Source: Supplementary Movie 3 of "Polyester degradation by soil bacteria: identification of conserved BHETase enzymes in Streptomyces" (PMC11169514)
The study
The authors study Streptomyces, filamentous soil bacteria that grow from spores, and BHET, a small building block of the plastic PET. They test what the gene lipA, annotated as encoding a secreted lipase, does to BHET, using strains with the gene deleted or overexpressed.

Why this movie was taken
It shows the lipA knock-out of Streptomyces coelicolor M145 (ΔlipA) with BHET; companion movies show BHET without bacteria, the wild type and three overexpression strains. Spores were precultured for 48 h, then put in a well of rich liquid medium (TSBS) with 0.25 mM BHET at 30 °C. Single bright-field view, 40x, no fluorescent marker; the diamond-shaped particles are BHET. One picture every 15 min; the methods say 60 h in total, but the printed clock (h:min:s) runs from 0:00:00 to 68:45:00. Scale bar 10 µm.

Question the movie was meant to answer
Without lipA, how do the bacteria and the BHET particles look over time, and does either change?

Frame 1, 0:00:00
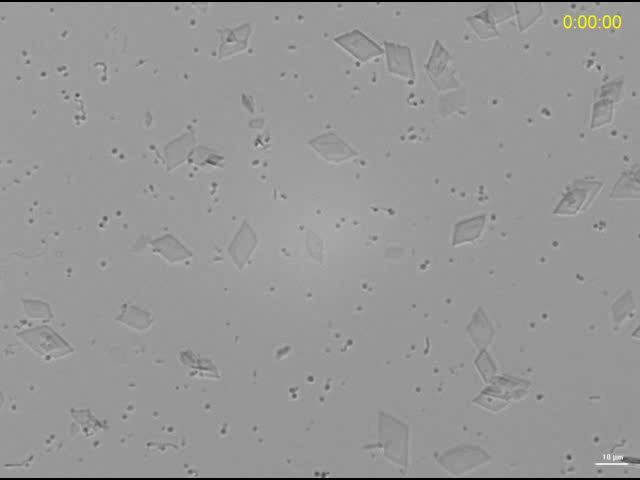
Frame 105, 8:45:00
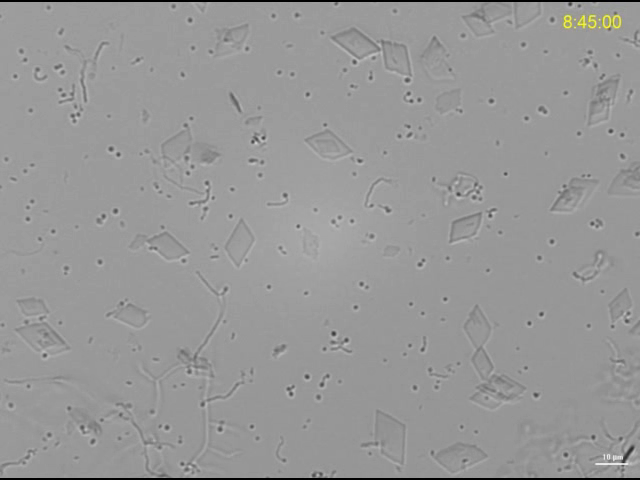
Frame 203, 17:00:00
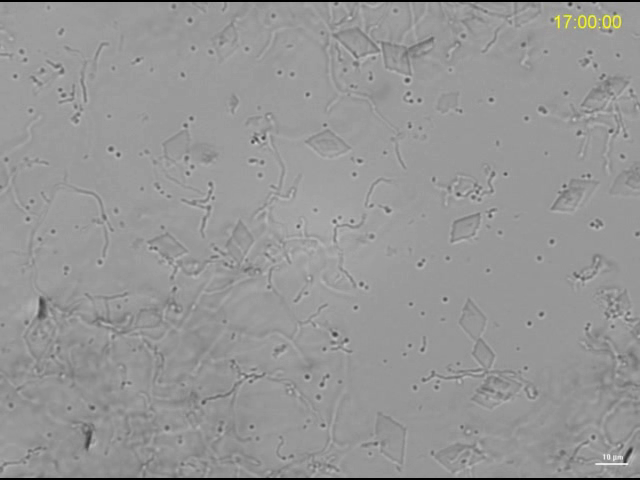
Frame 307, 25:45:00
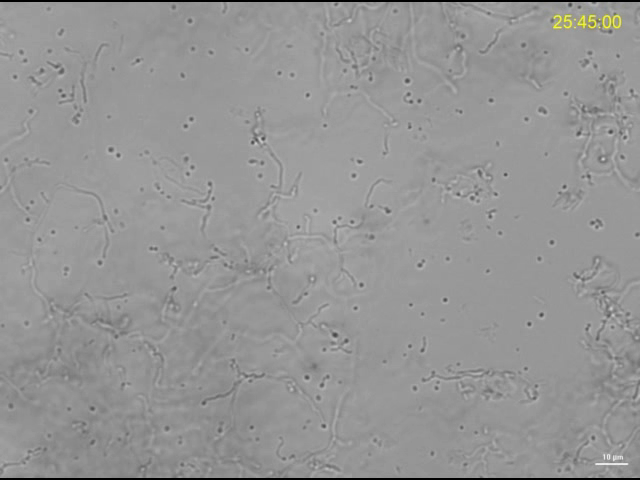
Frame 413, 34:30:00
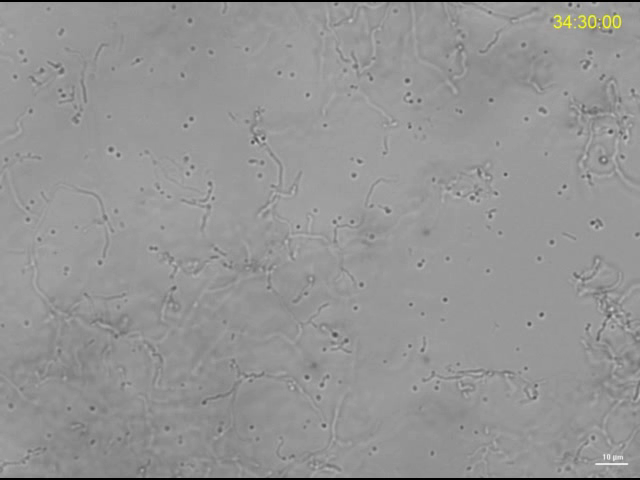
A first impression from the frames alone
Without LipA, crystals vanish across the whole field after a long delay, including crystals that no visible hypha touches. Seen: large plates change little for many hours, then pale, become ragged and mostly disappear between about 21:15 and 25:45. Plates without visible hyphal contact go within hours of those inside the mycelium. Inference: a change in the shared medium fits better than digestion at the hyphal surface. Possible causes are another secreted esterase draining dissolved BHET, a pH shift or a secreted surfactant. The late, fairly abrupt loss could reflect induced secretion of a second enzyme or a saturation threshold. Established: S. coelicolor has many putative lipolytic enzymes, so redundancy is plausible. Contact is not needed, at least in the imaged plane.

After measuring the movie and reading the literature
Crystals vanish near bacteria, even without lipA
In a Streptomyces strain lacking the lipase gene lipA, BHET crystals dissolve over about a day, including two of the 24 followed crystals that had no filament visible on them; the loss is already in the paper, also happens in the other strains, and its cause was not tested.

The cause of the loss could not be tested: there is no z-stack, cell-free medium, pH or dissolved-BHET measurement, and each strain is one field.

The first reader noticed that in the lipA knock-out, plates away from hyphae vanish along with those in the mycelium. The loss is real. Of 24 plates followed, most large ones are gone by 25.5-27 h and the last traces by 28.7 h; half-loss of usable large plates falls at 21.3-26.7 h. Plates become ragged and shrink while neighbouring dots remain in place, although those dots also lose about a third of their darkness over 35 h. 'Abrupt' is too strong: erosion begins at about 15-17 h.

Contact-free loss rests on few plates. Of five checked for out-of-focus blur, two (2 and 4) had no hypha visible on them and near-background surroundings; filaments were only 8-10 µm away, and plate 4 leans on a plate that meets a hypha. Two others (1 and 10) had rising blur before or during loss, and one was uninformative.

Proximity evidence conflicts. Three touched plates (12, 13, 18) outlast many open ones, but plates 9 and 10 beside the left mycelium go first among large plates, and half-loss is later toward the right (rho 0.78, p 0.008, n=10). Size does not significantly predict loss (rho 0.50, p 0.14).

Plates survive in the single cell-free movie to 68.5 h (4 of 4 strips; 5 of 8 windows flat) and are lost in all five strain movies. Plates without touching hyphae are lost by eye in wild type, S5 and S7; S3 is unclear. The effect is therefore not peculiar to ΔlipA.

The likeliest inference is that bacteria deplete or alter the liquid near the plates, perhaps by residual esterase activity, secreted or cell-bound. Because diffusion over 10 µm takes seconds, contact-free loss of a sparingly soluble compound would be unsurprising and does not separate an enzyme from pH, a solubiliser or uptake. Little ΔlipA conversion at 24-48 h by LC-MS does not help this reading, though that assay used 10 mM BHET.

The paper reports the knock-out loss, shows it in Fig. 5 and infers another enzyme. Secreted polyester hydrolysis by Streptomyces supernatant is known. What remains is plate-by-plate timing and a caution about reading crystal loss as LipA activity. Native versus heat-killed ΔlipA medium on fresh plates would decide it.

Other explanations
1. Local attack or steep local depletion near hyphae, with unseen out-of-plane hyphae: supported by the left-right trend, early plates 9 and 10 and blur at plates 1 and 10; opposed by plates 2 and 4 and late plates 12, 13, 18. About 25%.
2. pH change, surfactant, other solubiliser or BHET uptake instead of an esterase: not measured, compatible with the movie. About 25% as the specific cause.
3. Abiotic dissolution or light: 5 of 8 control windows are flat (0.95-1.05) to 68.5 h; the other 3 (overlapping or mobile plates) changed by 0.93-1.62 without loss; 4 of 4 control strips intact. About 2%.
4. Focus drift or plates floating off: explains some plates (5, 14, 16, 24 moved or flipped) and perhaps some contrast decline, not the ragged shrinkage. About 3%.
5. Late induction of a second enzyme: not tested and not needed, since erosion starts at about 15-17 h, as in-focus texture coverage levels off (0.38 at 8 h, 0.57 at 16 h; a check, a crude measure). About 5%.
6. Plates contain a less soluble oligomer: one supplier's BHET has about 5 wt% oligomers. Untested.
7. Contamination: untested; none noticed.

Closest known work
Nearest: PMC11169514 (source, opened): same loss and timing in the same movie, other enzyme already inferred. Left as new: only plate-by-plate timing and the note that 2 plates had no visible hypha on them. PMC3844369 (opened): Streptomyces thermoviolaceus clear zones on PCL and PCL-clearing culture supernatant, so secreted polyester hydrolysis at a distance is known in the genus; other polymer and species, no microscopy. PMC3292560 (opened): more than 50 putative lipolytic genes in S. coelicolor; BHET not addressed in passages read. PMC11485624 (opened): another Streptomyces PET hydrolase on BHET in vitro. PMC11378152 (opened): BHET crystallisation, oligomer content; no bacteria. PMC8982334 (opened): BHET hydrolase assays. PMC7104285 (abstract only): S. scabies Sub1 on PET.

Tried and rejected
Size-graded dissolution as a claim: dropped, correlation not significant (rho 0.50, p 0.14; 0.31, p 0.42 without the smallest plate). A uniform, well-mixed medium as shown: dropped because of the left-right trend. Contact-free loss in S3: withdrawn as unclear. Directional shrinkage: remnant of plate 1 shifts left, plate 2 right, no consistent direction. Automatic area of plate 6 and traces 7, 8, 11: affected by neighbours or hyphae. Three of 8 control windows were not clean. Literature searches found nothing closer.

